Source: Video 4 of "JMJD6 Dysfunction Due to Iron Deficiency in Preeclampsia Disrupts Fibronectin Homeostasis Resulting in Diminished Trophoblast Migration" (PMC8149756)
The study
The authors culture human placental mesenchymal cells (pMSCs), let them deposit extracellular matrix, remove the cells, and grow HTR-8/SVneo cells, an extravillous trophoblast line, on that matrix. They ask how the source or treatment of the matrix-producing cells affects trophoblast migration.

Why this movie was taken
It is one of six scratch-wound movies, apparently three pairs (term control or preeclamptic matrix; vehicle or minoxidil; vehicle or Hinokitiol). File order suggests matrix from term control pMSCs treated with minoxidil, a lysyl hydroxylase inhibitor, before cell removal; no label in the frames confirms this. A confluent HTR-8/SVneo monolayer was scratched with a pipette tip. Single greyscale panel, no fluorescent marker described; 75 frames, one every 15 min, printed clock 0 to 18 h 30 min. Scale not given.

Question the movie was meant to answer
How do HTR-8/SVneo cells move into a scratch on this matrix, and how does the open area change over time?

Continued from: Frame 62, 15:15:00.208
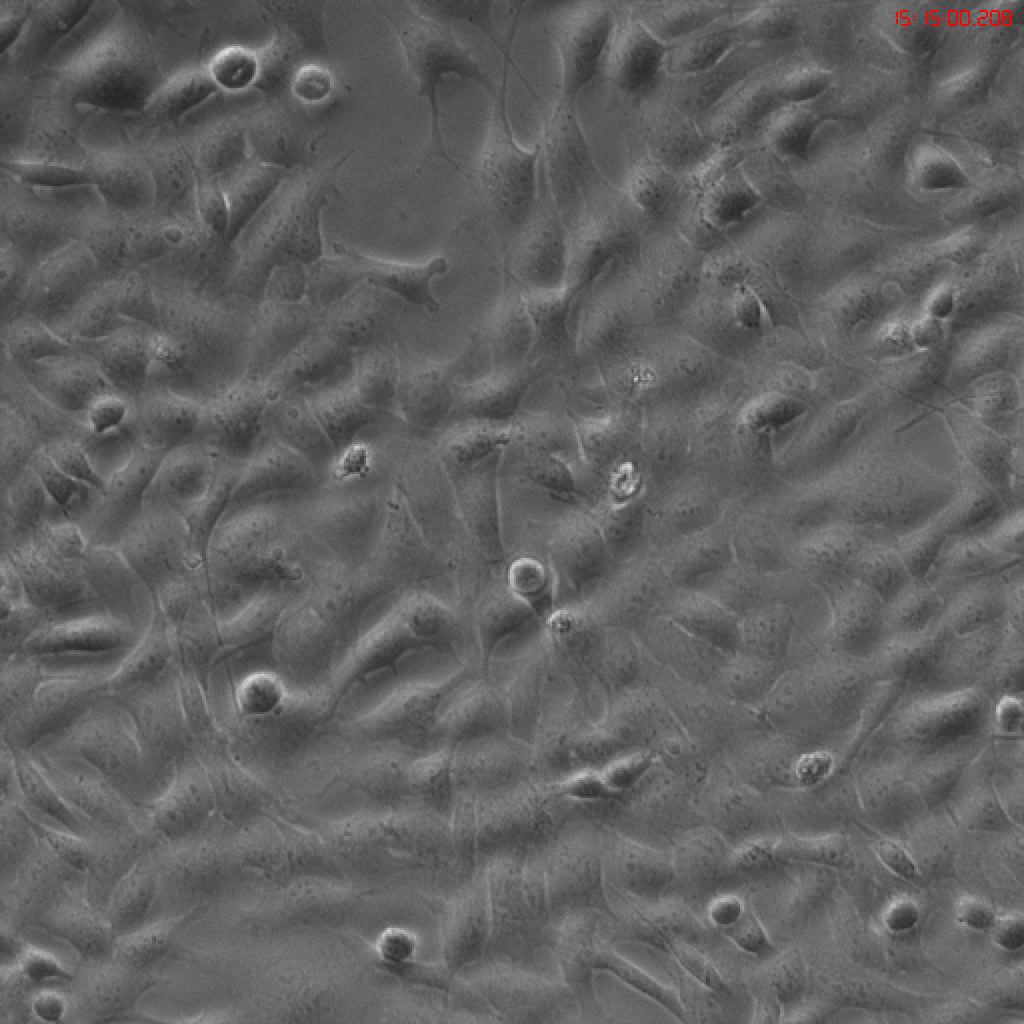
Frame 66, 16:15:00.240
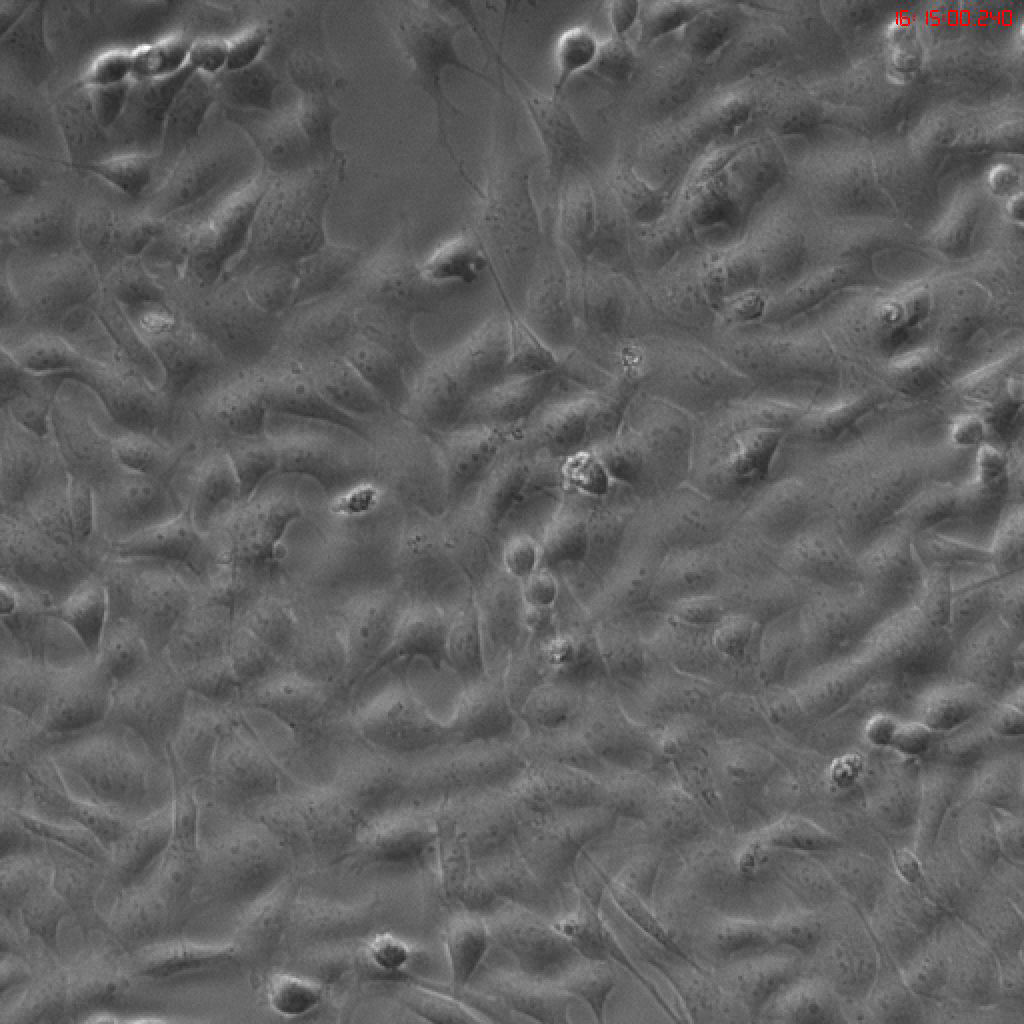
The trophoblasts again divide more than they advance, trimming the bare area only slightly, to about 4% of the field. At the upper left edge, three neighbouring cells split in turn, one going from angular to round to paired within about 45 minutes, leaving a row of partly rounded daughters that barely push the margin. The two rounded cells there were therefore mitotic. The round left-sheet cell splits within 15 minutes and flattens by 45, and a right-sheet cell rounds, divides and respreads within the hour. Several other right-sheet cells also pair.

The left sheet fills in behind the forked margin cell as that cell shortens and rounds up. Its outline is still irregular, so it may have lost traction or may be entering mitosis. Across the opening, the upper cell's thin process still reaches a right-margin cell, a tether rather than closure. The slit beneath the arched cell in the healed strip persists. The round lower-left cell stays undivided, suggesting delayed mitosis or weak adhesion; the left-sheet granular cluster persists without respreading, still favouring death.

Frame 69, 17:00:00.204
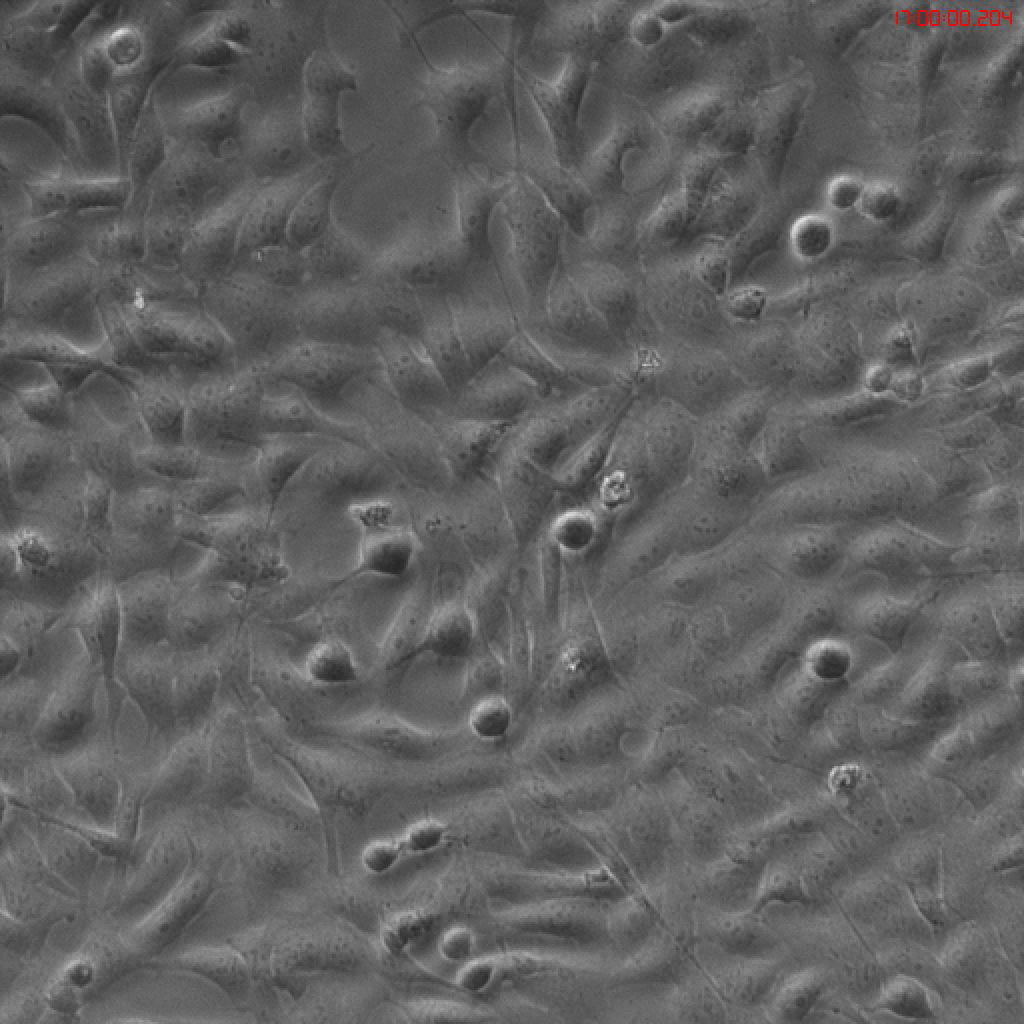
The trophoblasts hardly change the total open area, about 3–4% of the field, because mitotic rounding now loosens cover as fast as spreading adds it. The upper cell moves down toward the right margin as its tether shortens, suggesting contraction against a held tip, but it leaves bare substrate behind. The rounded forked cell flattens without a visible split, supporting lost traction over mitosis, and helps seal the lower end of the central opening.

Several cells round while the slit in the healed strip widens and a gap appears beside the left-sheet granular cluster; rounding probably draws cover away, but tension from neighbours could contribute. In the right sheet, two flattened, angular cells round and split within about 30 minutes, and a third has just rounded. Two lower cells also divide, while most upper-left daughters respread. The round lower-left cell loses its smooth outline within 15 minutes and becomes a lobed, blebbed body that stays attached, with no clear split; late division, recovery and damage all remain possible.

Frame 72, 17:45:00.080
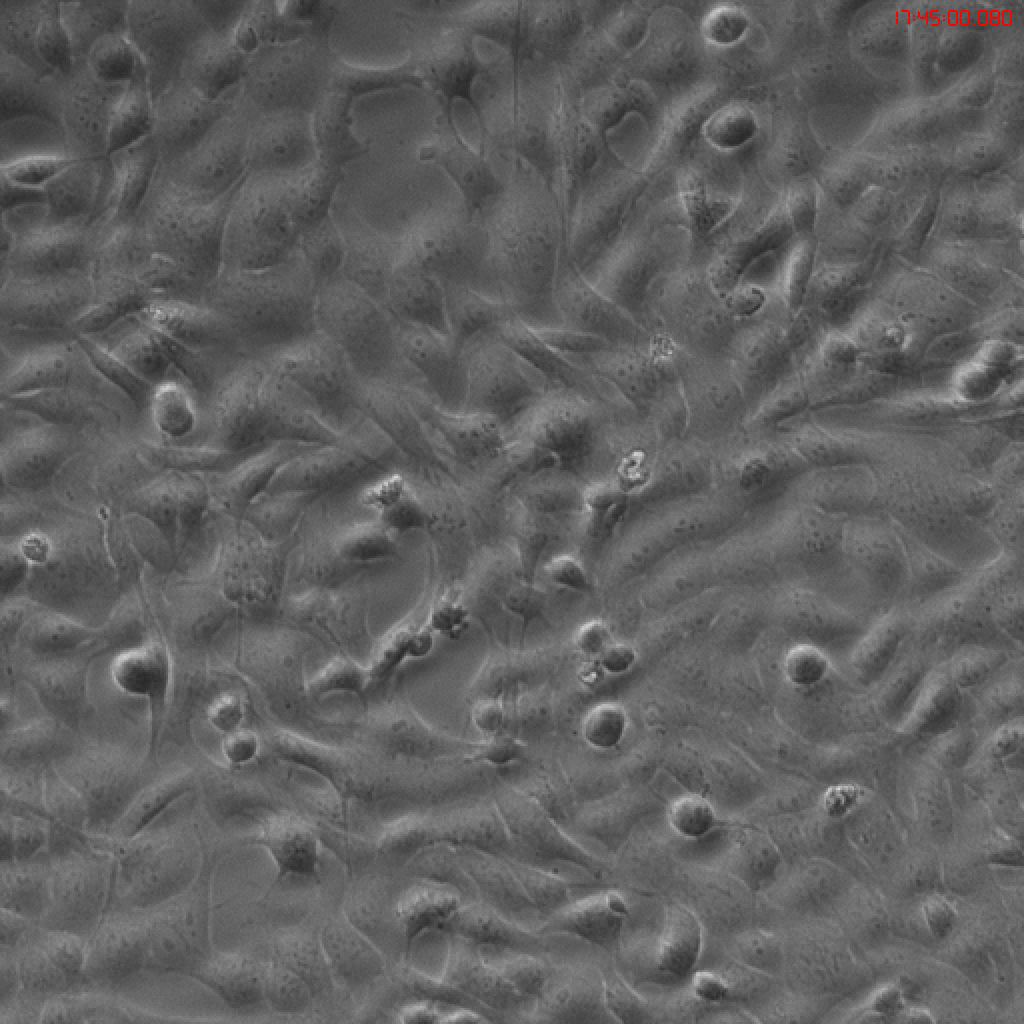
The trophoblasts remain in a burst of division, so local closure is largely offset by local loss of cover, and about 3–4% of the field stays bare. The main gain is at the central opening: a left-margin cell extends a process to the upper cell within about 30 minutes, cutting off the opening's top. Earlier tethers there failed, so this one may too.

The cells that rounded around the healed-strip slit and granular cluster were mitotic. Most split within 30 minutes and begin flattening by 45, yet bare substrate persists between them and the slit keeps growing, supporting rounding as a cause of the lost cover. One lower-left cell rounds and splits in about 30 minutes. Between the two bare patches, another elongates, then becomes a small lobe beside a heavily blebbed one, probably late cytokinesis, though death is possible. The lower-left blebbed body smooths and spreads again, which favours recovery or late division over death.

New gaps also open in the lower left sheet, and more cells round in both sheets. One right-sheet cell stays round throughout without splitting. The granular cluster persists, consistent with dead remains.

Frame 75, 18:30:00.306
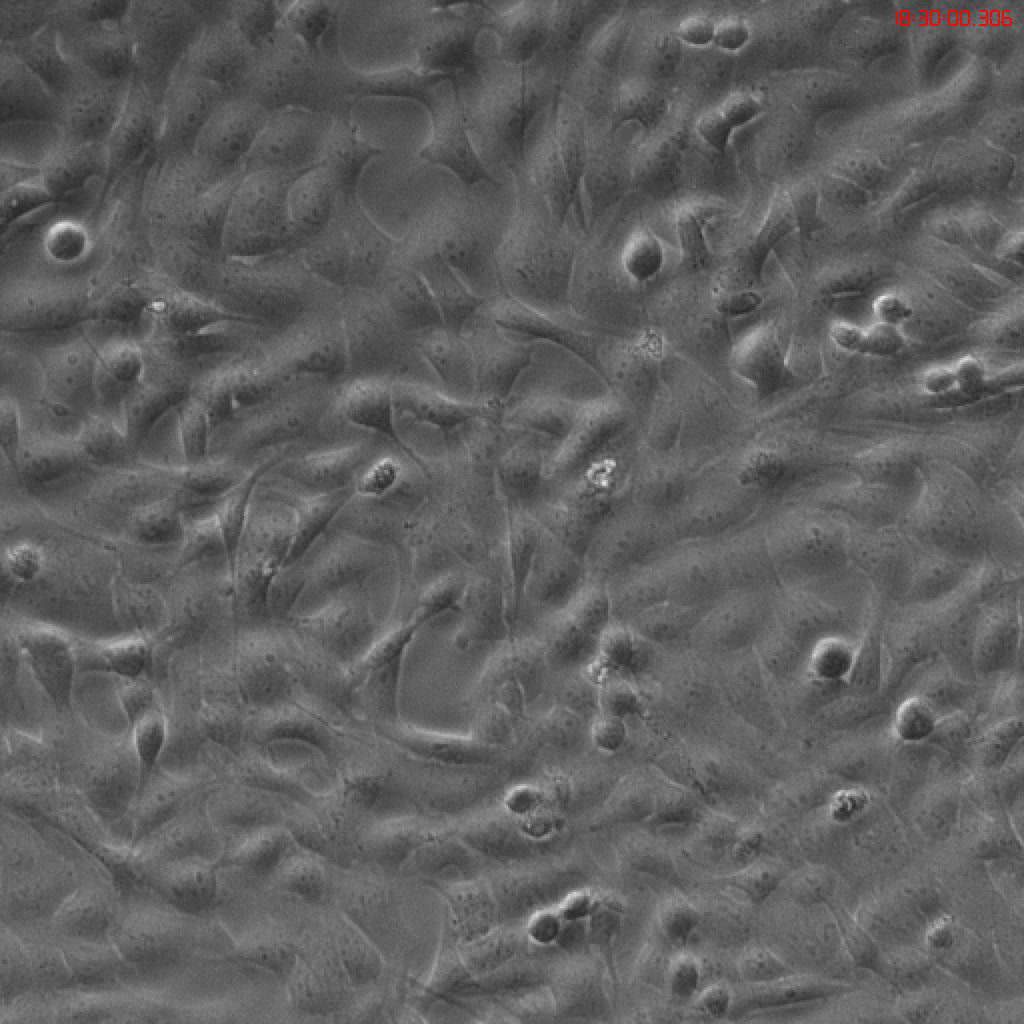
The trophoblasts end the recording with the wound nearly closed but not sealed, leaving about 3% of the field bare. The process that cut off the top of the central opening holds, and pointed fronts from both margins narrow the opening's waist. Beside the granular cluster, a cell spreads a thin sheet across much of the bare patch, whereas the slit in the healed strip stays open and widens.

The blebbed, two-lobed cell between them was dividing: its blebs vanish within 15 minutes and two daughters stretch out end to end, so death no longer fits. A lower-left cell rounds, splits and flattens within 45 minutes, and at least six others divide. One round right-sheet cell remains undivided, suggesting delayed mitosis or poor adhesion. New rounding and small gaps still offset spreading.

Overall, early migration did most of the closing; later, division both supplied cells and briefly loosened cover. Without its paired control, this movie cannot show minoxidil's effect.

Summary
HTR-8/SVneo trophoblasts close the wound by extending protrusions, gripping the matrix and drawing attached followers forward. Probably actin assembly, integrin adhesion and myosin traction drive this, but none was labelled. At 0 h the sheets bordered a bare strip covering about 60% of the field. By 2 h 30 min margin cells had spread into it, and a surviving clump in the gap had flattened into a living island. Fronts advanced unevenly, with leaders stretching ahead and occasional cells detaching. The sheets joined through the island by 8 h 45 min and a leader crossed the central opening by 11 h 15 min, when about 10% stayed bare. Some later bridges failed.

Closure slowed once the sheets had joined, probably partly because little open margin remained. Cells divided throughout, and from about 12 h division became more conspicuous than advance. Dividing cells rounded, split and usually respread within about an hour, adding cells but briefly loosening cover. About 3% was still bare at 18 h 30 min.

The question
The cells move mainly as connected but loosely ordered sheets, with individual leaders and an island that forms a bridge. Bare area fell from about 58% at 0 h to 36% at 5 h, 19% at 8 h, 16% at 8 h 45 min, 11% at 11 h 15 min, 4–5% at 15 h 15 min and about 3% at 18 h 30 min. That is about 5 percentage points per hour until the sheets joined, fastest between about 6 and 9 h, then little more than one.

The movie answers clearly how this field closes; the frames at 0, 8 h 45 min, 11 h 15 min and 18 h 30 min show it best. Its answer on rate is good for the first nine hours and weaker late, when thin cell margins and bare floor look alike, and there is no scale. It cannot by itself show whether minoxidil-treated matrix alters migration. In the movie that file order makes its partner, a gap of the same starting width was almost fully covered by 8 h, when this one was still about 19% bare. That would fit slower closure on this matrix, but the treatments are inferred and this is one field each.

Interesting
Division becomes conspicuous late and can expose substrate, as around the slit that widens in the healed strip after 16 h 15 min. Wounding or fresh medium may have brought cells into cycle together, although the field also holds more cells later. The likely partner movie also shows many rounded cells late, hours after its wound closed, so an open wound is not needed for it. I am confident about the divisions, moderately about the exposed patches, and unsure of the cause. A FUCCI reporter, per-cell mitosis counts and a mitotic inhibitor would test this.

Some rounded or blebbing cells flatten without a visible split, while others take hours to resolve: one left-margin cell stayed round from about 9 h 30 min to 14 h 15 min, then flattened undivided. An island cell, round for nearly three hours, ended as a granular patch. Delayed mitosis, weak adhesion, damage or death could explain them. I am confident about the behaviour, not its cause. Live histone, caspase and membrane-integrity reporters, on vehicle and treated matrix, would separate these.

Contact does not guarantee closure: the upper bridge repeatedly fails, whereas the island link lasts. Local tension, junction strength or scratch-damaged matrix may decide this. My confidence is moderate for the pattern and low for the cause. Laser-cutting tethers, imaging cadherins and fibronectin, and comparing a barrier-made gap would test these ideas.

